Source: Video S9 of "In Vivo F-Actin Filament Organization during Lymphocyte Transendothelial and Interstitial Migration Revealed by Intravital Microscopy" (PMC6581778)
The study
The authors use confocal intravital microscopy of mouse inguinal lymph nodes to film lymphocytes carrying LifeAct-GFP, which binds F-actin, as they leave high endothelial venules (HEVs) and move in the surrounding tissue.

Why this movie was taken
It is part of the analysis of cell shape and path in the tissue. LifeAct-GFP lymphocytes were transferred into a host mouse, and cells that had already left and moved away from the HEVs were followed. One cell, with no inhibitor mentioned, is shown in a single panel, in X-Y view. The green object is a 3D surface made in Imaris from the LifeAct-GFP signal; it approximates cell outline and is not a raw fluorescence image. The line is the cell's track, coloured by time from violet (early) to red (late). Original images were about 15 s apart; the printed clock runs from about 0:32 to 21:44 (min:s). Scale bar 3 µm.

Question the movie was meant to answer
How does the cell's shape change over time, and how does it relate to the path it takes?

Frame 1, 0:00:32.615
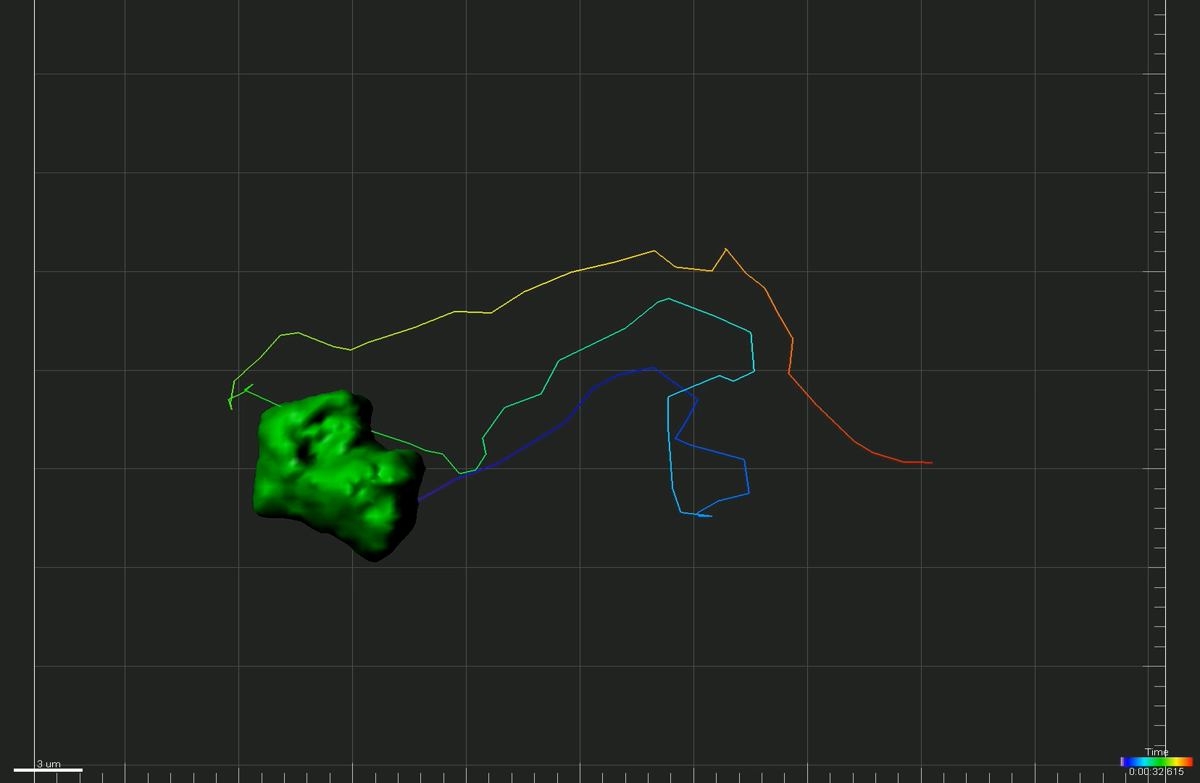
A naive-type lymphocyte (probably a T or B cell) that has already left an HEV is moving through the lymph node parenchyma, a tight space of neighbouring lymphocytes and a fibroblastic reticular network, neither of which is shown here. In lymph nodes generally, chemokine signals such as CCR7 ligands act through DOCK2 and Rac to build actin at the front, Rho and myosin II contract the rear, and the soft cell body squeezes through gaps with little need for strong adhesion (reviewed in PMC4865483). LifeAct-GFP reports that F-actin, but the rendered surface gives only an approximate outline, so it cannot show where filaments are enriched.

The cell now is compact and irregular in X-Y, roughly 7.5 by 9 µm, with blunt lobes separated by a notch and no single elongated axis or obvious uropod. It is probably weakly polarised or between steps, though one frame cannot show which lobe leads. The track, drawn in full in advance, shows that the cell will leave on the side of the lobed end, turn sharply, come back close to this position, then set out again, covering about 30 µm end to end. The test is whether elongation goes with the straight runs and rounding or new protrusions with the turns.

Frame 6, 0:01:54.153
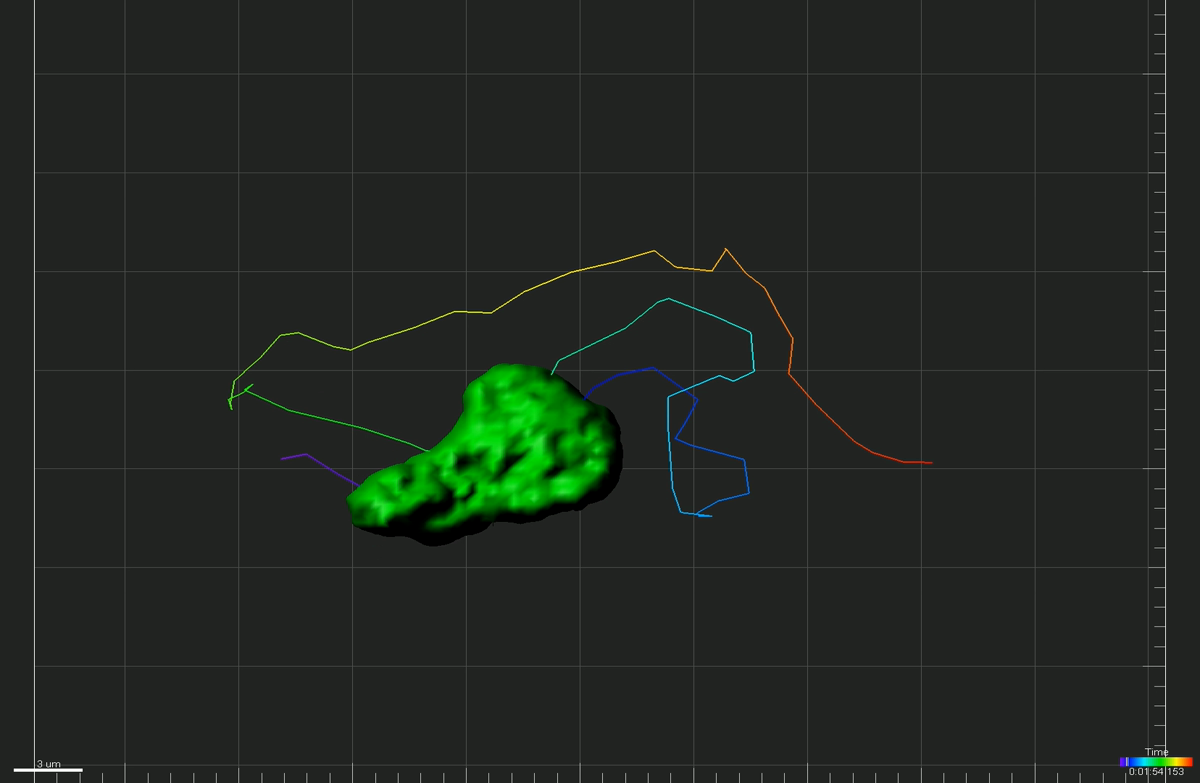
The lymphocyte has polarised and set off: its front has advanced about 9 µm while its rear has moved only about 4 µm, stretching the body to 12 or 13 µm. The side facing the outgoing path now clearly leads. The cell first extended lobes there and became wedge-shaped, was briefly compact again around 1:21, then narrowed into two lobes joined by a waist at 1:37, and now has a broad front with a tapering rear.

The narrowing, 5 to 5.5 µm wide, stays at about the same place in the tissue while the front enlarges beyond it from about 7 to 8 µm. The body was about 7 µm wide at that very spot 16 s before the waist appeared, however, so it did not squeeze through a ready-made narrow gap there in this plane. A contractile ring in its own cortex, or a neighbour pressing in after the front had passed, fits better. Arp2/3-driven actin growth is probably expanding the front, with myosin II yet to pull in the uropod-like tail.

The body's centre moved about 7 µm in 82 s, near 5 µm/min, along a fairly straight part of the track, so elongation accompanies directed movement so far.

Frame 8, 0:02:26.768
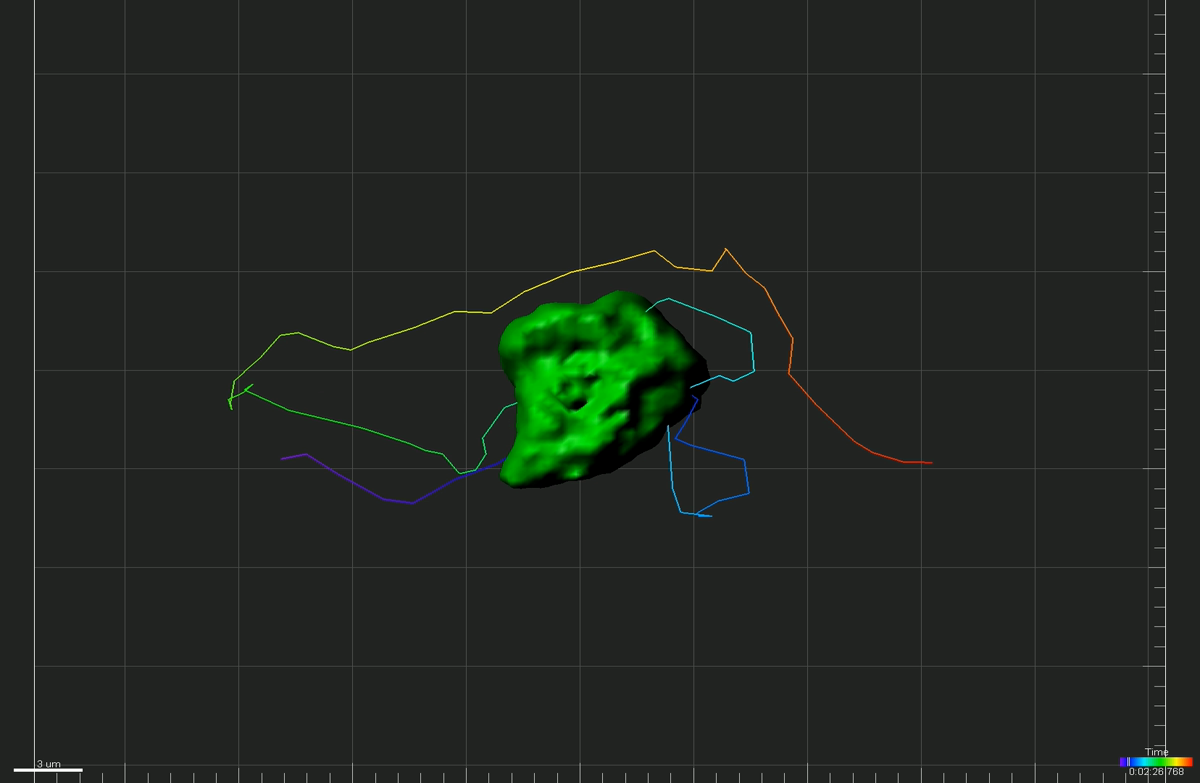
The lymphocyte has completed the step by retracting its rear, probably through myosin II contraction of the tail cortex, as the earlier note anticipated. The tail tip moved about 7 µm in 33 s, most of it in the first half, while the front gained only about 4 µm. The body shortened from nearly 13 to about 11 µm and became broad, with just a short pointed tail left. The constriction is gone now that the tail has passed that spot, which does not tell a pressing neighbour from a cortical ring that relaxed.

The body's centre moved about 5.5 µm, near 10 µm/min, roughly twice its earlier pace, and peaked near 13 µm/min in the first 16 s, when the tail moved most. The fastest movement so far thus comes as the cell shortens, so elongation seems to be one half of a stretch-and-retract cycle rather than a marker of speed.

In the last 16 s a blunt lobe also swelled on the trailing flank, beside the tail. It may be a competing protrusion or cytoplasm pushed sideways by contraction; weakening polarity before the sharp turn ahead is possible but untested.

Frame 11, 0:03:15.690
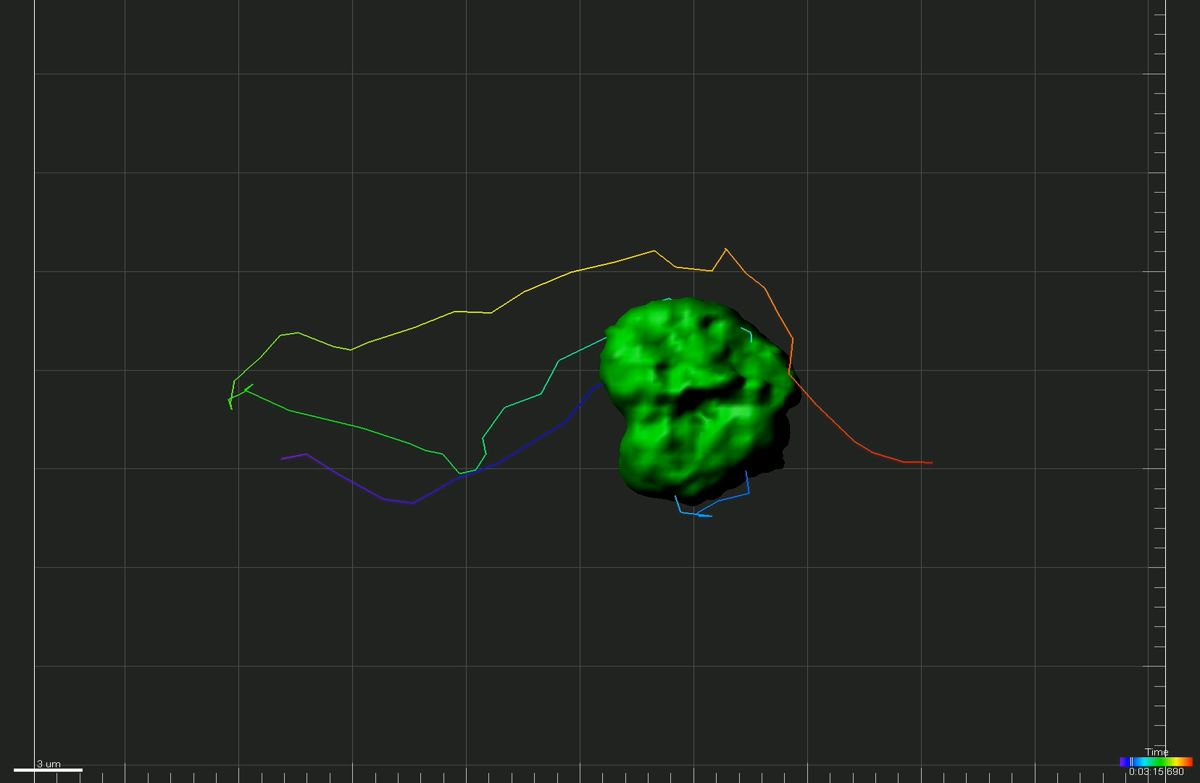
The lymphocyte is switching fronts: it ran another stretch-and-retract cycle, then stopped extending forward and built a new lobe sideways, on the side its track takes next. First a narrow lobe pushed about 2 µm ahead while the rear barely moved. By 2:59 the body had stretched to about 11 µm. In the last 16 s the rear advanced another 2 to 2.5 µm while the front gained only about 0.5 µm, and the cell bulged about 3 µm to the side, leaving two broad lobes divided by a groove.

The old front probably lost Rac/Arp2/3 activity or met an obstacle, while rear contraction pushed cytoplasm into the new lobe or local actin growth extended it; the surface cannot separate these. The body's centre averaged between 5 and 6 µm/min, half its previous pace: it was slowest, under 5 µm/min, as the narrow lobe reached out, and reached about 9 µm/min as the rear emptied into the side lobe.

The flank lobe noted earlier did not become this front; it merged into the blunt rear. A small knob on the same flank also came and went, so the cell seems to try several protrusions and keep few. The turn thus begins with shortening and a new lobe, as predicted.

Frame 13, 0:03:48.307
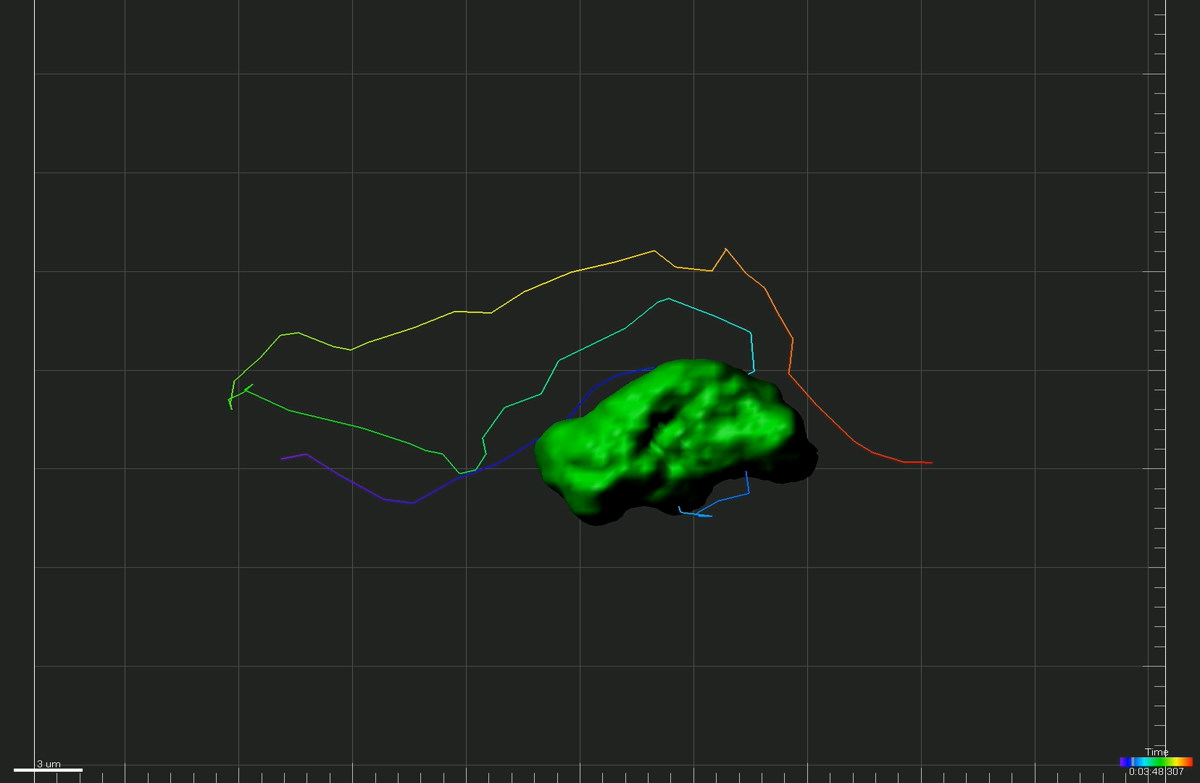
The lymphocyte is reorganising its polarity within the turn, stretching along a new axis while barely travelling. By 3:32 it had narrowed to about 7.5 µm and lengthened from about 10.5 to nearly 13 µm, drawing the side lobe out obliquely toward tissue it had recently crossed. In the next 16 s the old front withdrew nearly 3 µm, that lobe gained nearly 2 µm, and the opposite end bulged 1 to 2 µm, swinging the long axis by about 45°.

With two ends extending apart, the cell probably has competing protrusive fronts, while cortical contraction over the old front pushes cytoplasm into both. Squeezing between neighbours could also flatten it this way, and tilt in depth could contribute in this X-Y view.

The body's centre shifted only about 2.5 µm, near 4 µm/min, toward the side of the turn. Elongation therefore does not mark straight, fast runs alone, which corrects the simple prediction in the first note: the turn began with shortening but continues with stretching. Neither end has clearly won yet.

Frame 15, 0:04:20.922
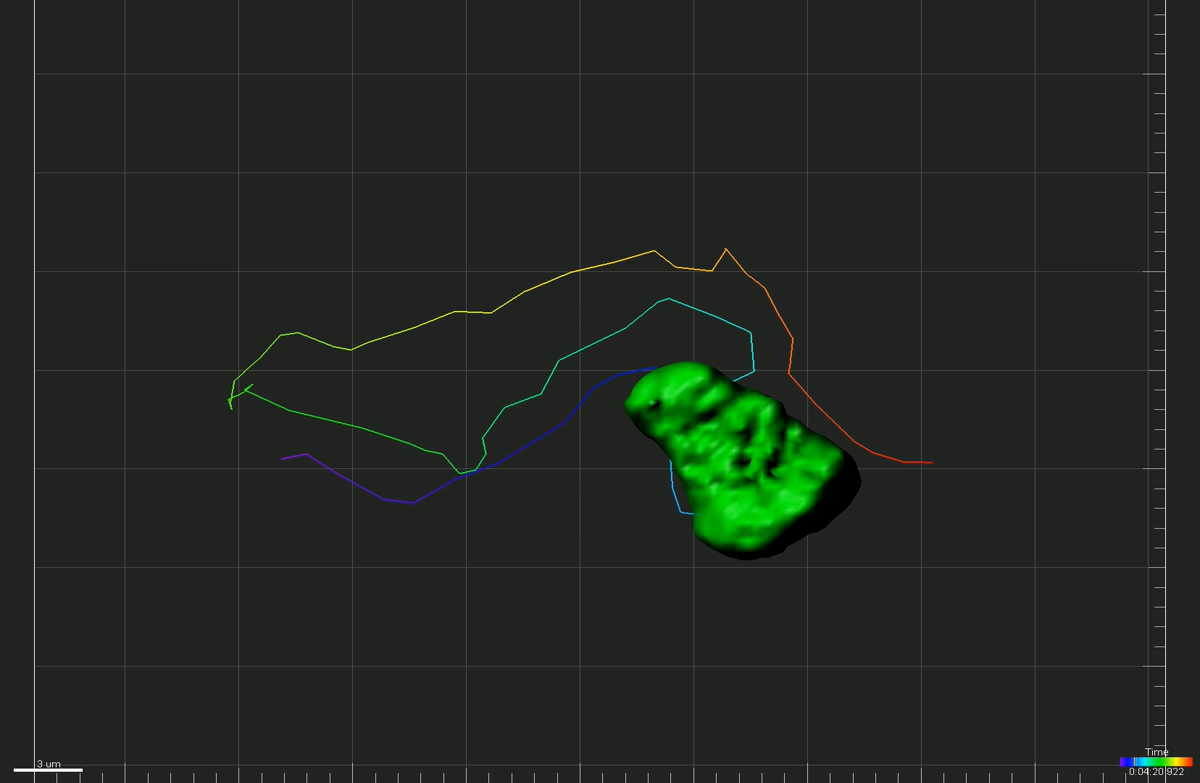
The lymphocyte has settled the contest between its two ends: it gave up the oblique lobe that reached back over crossed tissue, and the opposite end became the front. For the first 16 s both ends held on, stretching the body to about 13 µm while its centre barely moved. In the next 16 s the oblique lobe withdrew nearly 4 µm. Meanwhile the winning end advanced 1 to 1.5 µm and broadened to about 8 µm, leaving a narrower rear that stayed near its old place.

Myosin II contraction probably emptied the losing lobe into the winner, where Rac/Arp2/3 activity could sustain a wide front; a tilt into depth could exaggerate the withdrawal. The long axis swung by roughly 50 to 60°, and the centre moved about 3 µm, mostly during retraction, again linking stretching to pausing and shortening to travel.

The lobe first seen at 3:15 therefore did not become the lasting front, contrary to my earlier reading.

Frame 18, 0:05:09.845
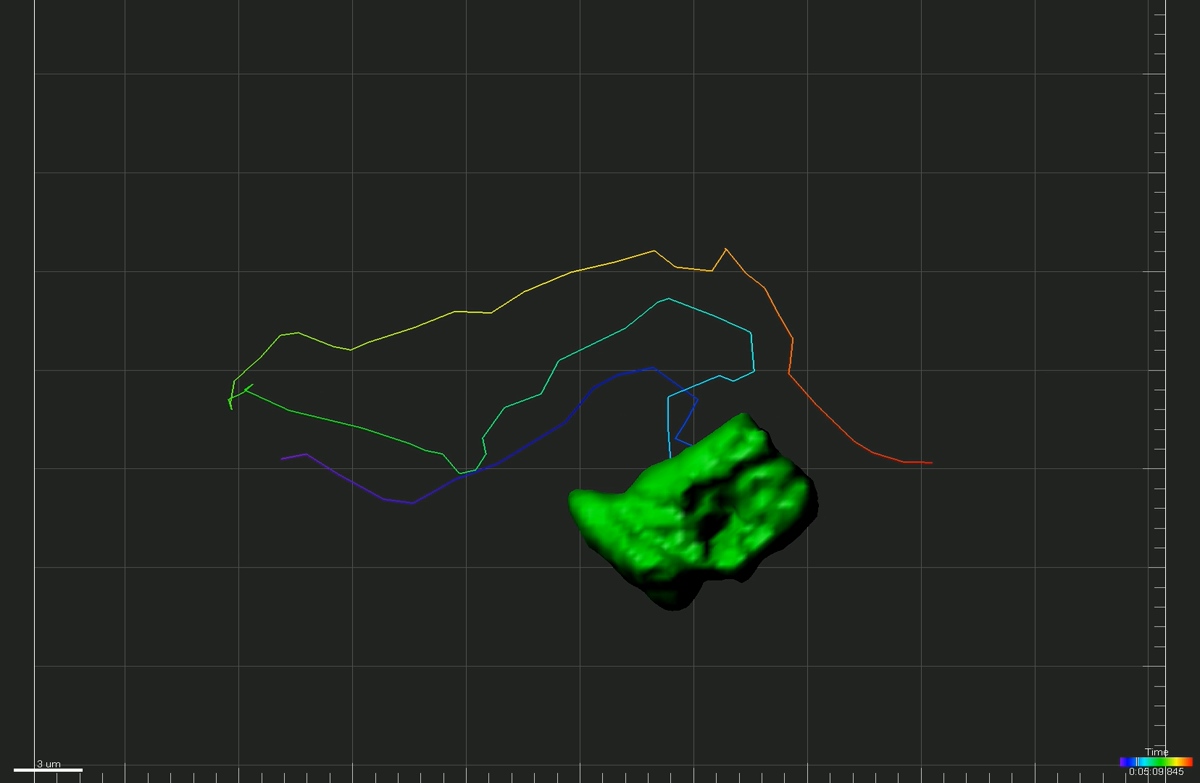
The lymphocyte is still searching within its turn: it drew in much of the narrow rear, but the broad end did not persist as a single front. In the first 16 s the rear tip withdrew about 2.5 µm, probably by myosin II contraction, leaving a blunt body about 11 by 7 µm with a point still at that corner. One corner of the broad end then shot out sideways by about 3 µm in 16 s. By now it has gained another 2 µm or so and bent back alongside the body, toward the side its track follows next, while a smaller lobe bulges on the opposite flank.

Local Rac/Arp2/3 activity, or cytoplasm squeezed into a gap, could drive this lobe; its bend suggests steering around a neighbour.

The body's centre moved only about 3 µm in 49 s, near 4 µm/min. It reached about 6 µm/min during the retraction and slowed to between 4 and 5 while the side lobe grew, so retraction carries the cell far only when one front holds. My earlier reading that the contest was settled was premature.

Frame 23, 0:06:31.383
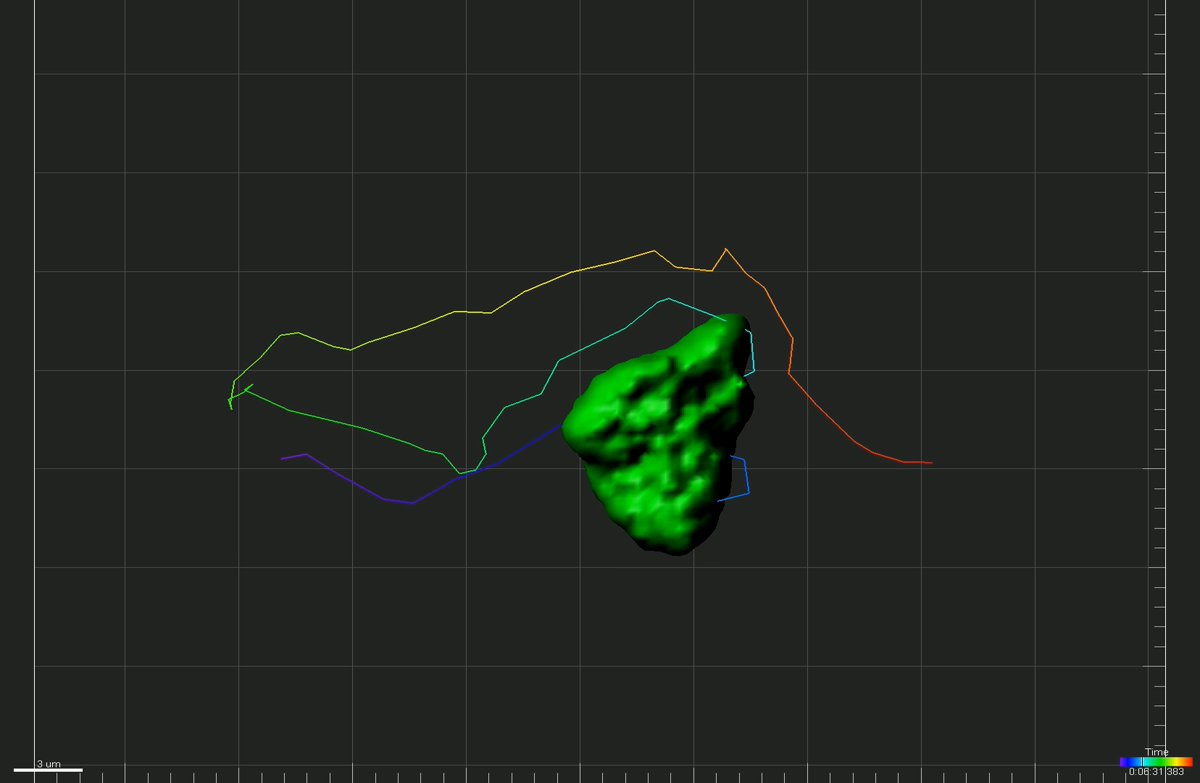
The lymphocyte has committed to a front that leads it back toward tissue it crossed earlier, ending a long search. For the first 49 s its centre barely moved. It filled the cleft between its lobes, lost a spike on the returning side, and by 5:42 was a dome about 10.5 µm wide.

It then narrowed to about 7 µm and lengthened to about 13 µm, withdrawing its side corners while the flank facing the return path pushed out about 3 µm, so the long axis turned nearly 90° by remodelling rather than by rigid rotation. Stronger Rac/Arp2/3 activity in one lobe, with cortical contraction at the others, could explain this, as could a gap opening between neighbours. The small lobe noted at 5:09 became the tail; the large bent lobe did not become the front.

In the last 16 s the rear advanced about 3.5 µm, the front nearly kept pace and the centre reached roughly 10 µm/min. The body stayed near 13 µm long, so fast travel needs coordinated ends rather than shortening, refining my earlier reading. A new side lobe may still compete.

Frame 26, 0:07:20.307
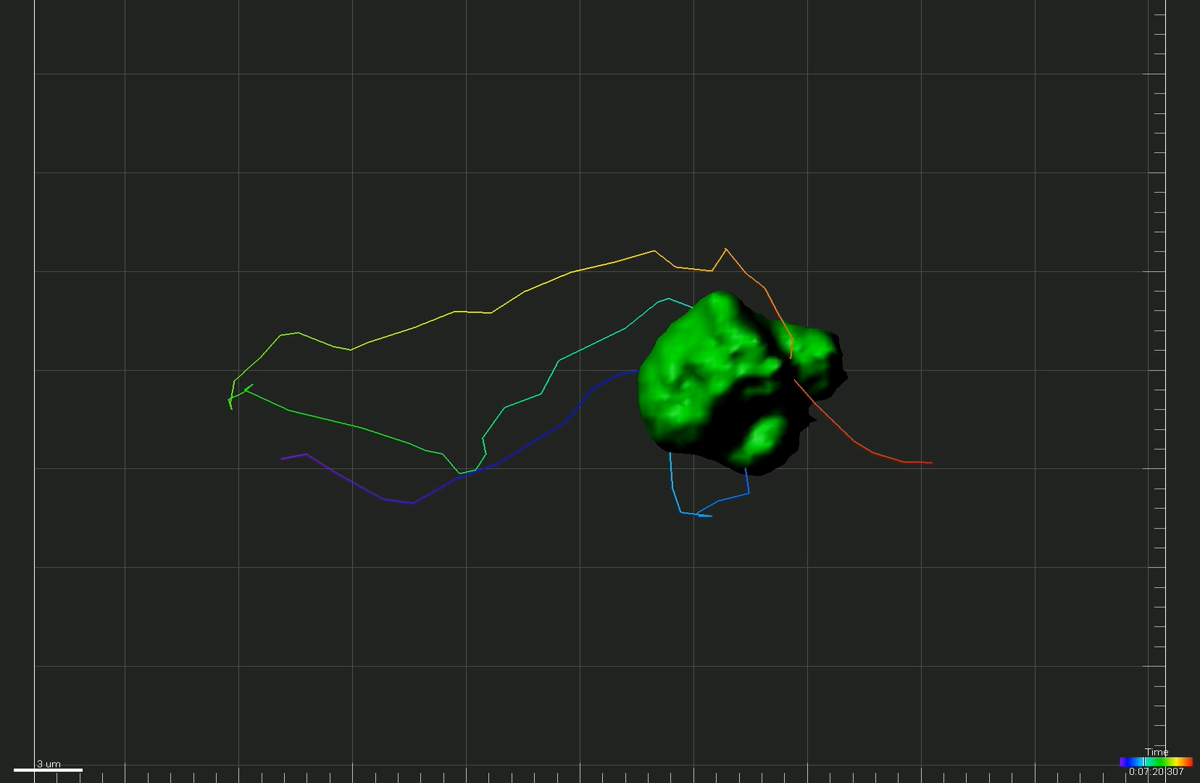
The lymphocyte has changed direction again: it pulled in its tail, gave up the side lobe facing the return path, and put out a new protrusion on the opposite flank. In the first 16 s the rear advanced about 2.5 µm while the front barely moved, so the body shortened from nearly 13 to about 10 µm. Over the next 33 s the tail was absorbed into the body and the side lobe withdrew about 3.5 µm. Meanwhile a lobe about 3 µm wide appeared on the far side, mostly within 16 s, and a groove now sets it apart.

Cortical myosin II contraction probably displaced cytoplasm toward the new lobe, with local Rac/Arp2/3 activity or a gap between neighbours fixing its position. The lobe emerges partly behind the body, and the companion X-Z view shows the cell reaching about 2 µm further in depth 16 s before, so some of this protrusion probably grew out of sight.

The body's centre moved about 4 µm in 49 s, near 5 µm/min. It touched 9 µm/min while one side emptied and the other filled, then fell to about 3, so the fast pace did not last, and my earlier statement that the cell had committed to a front was premature.

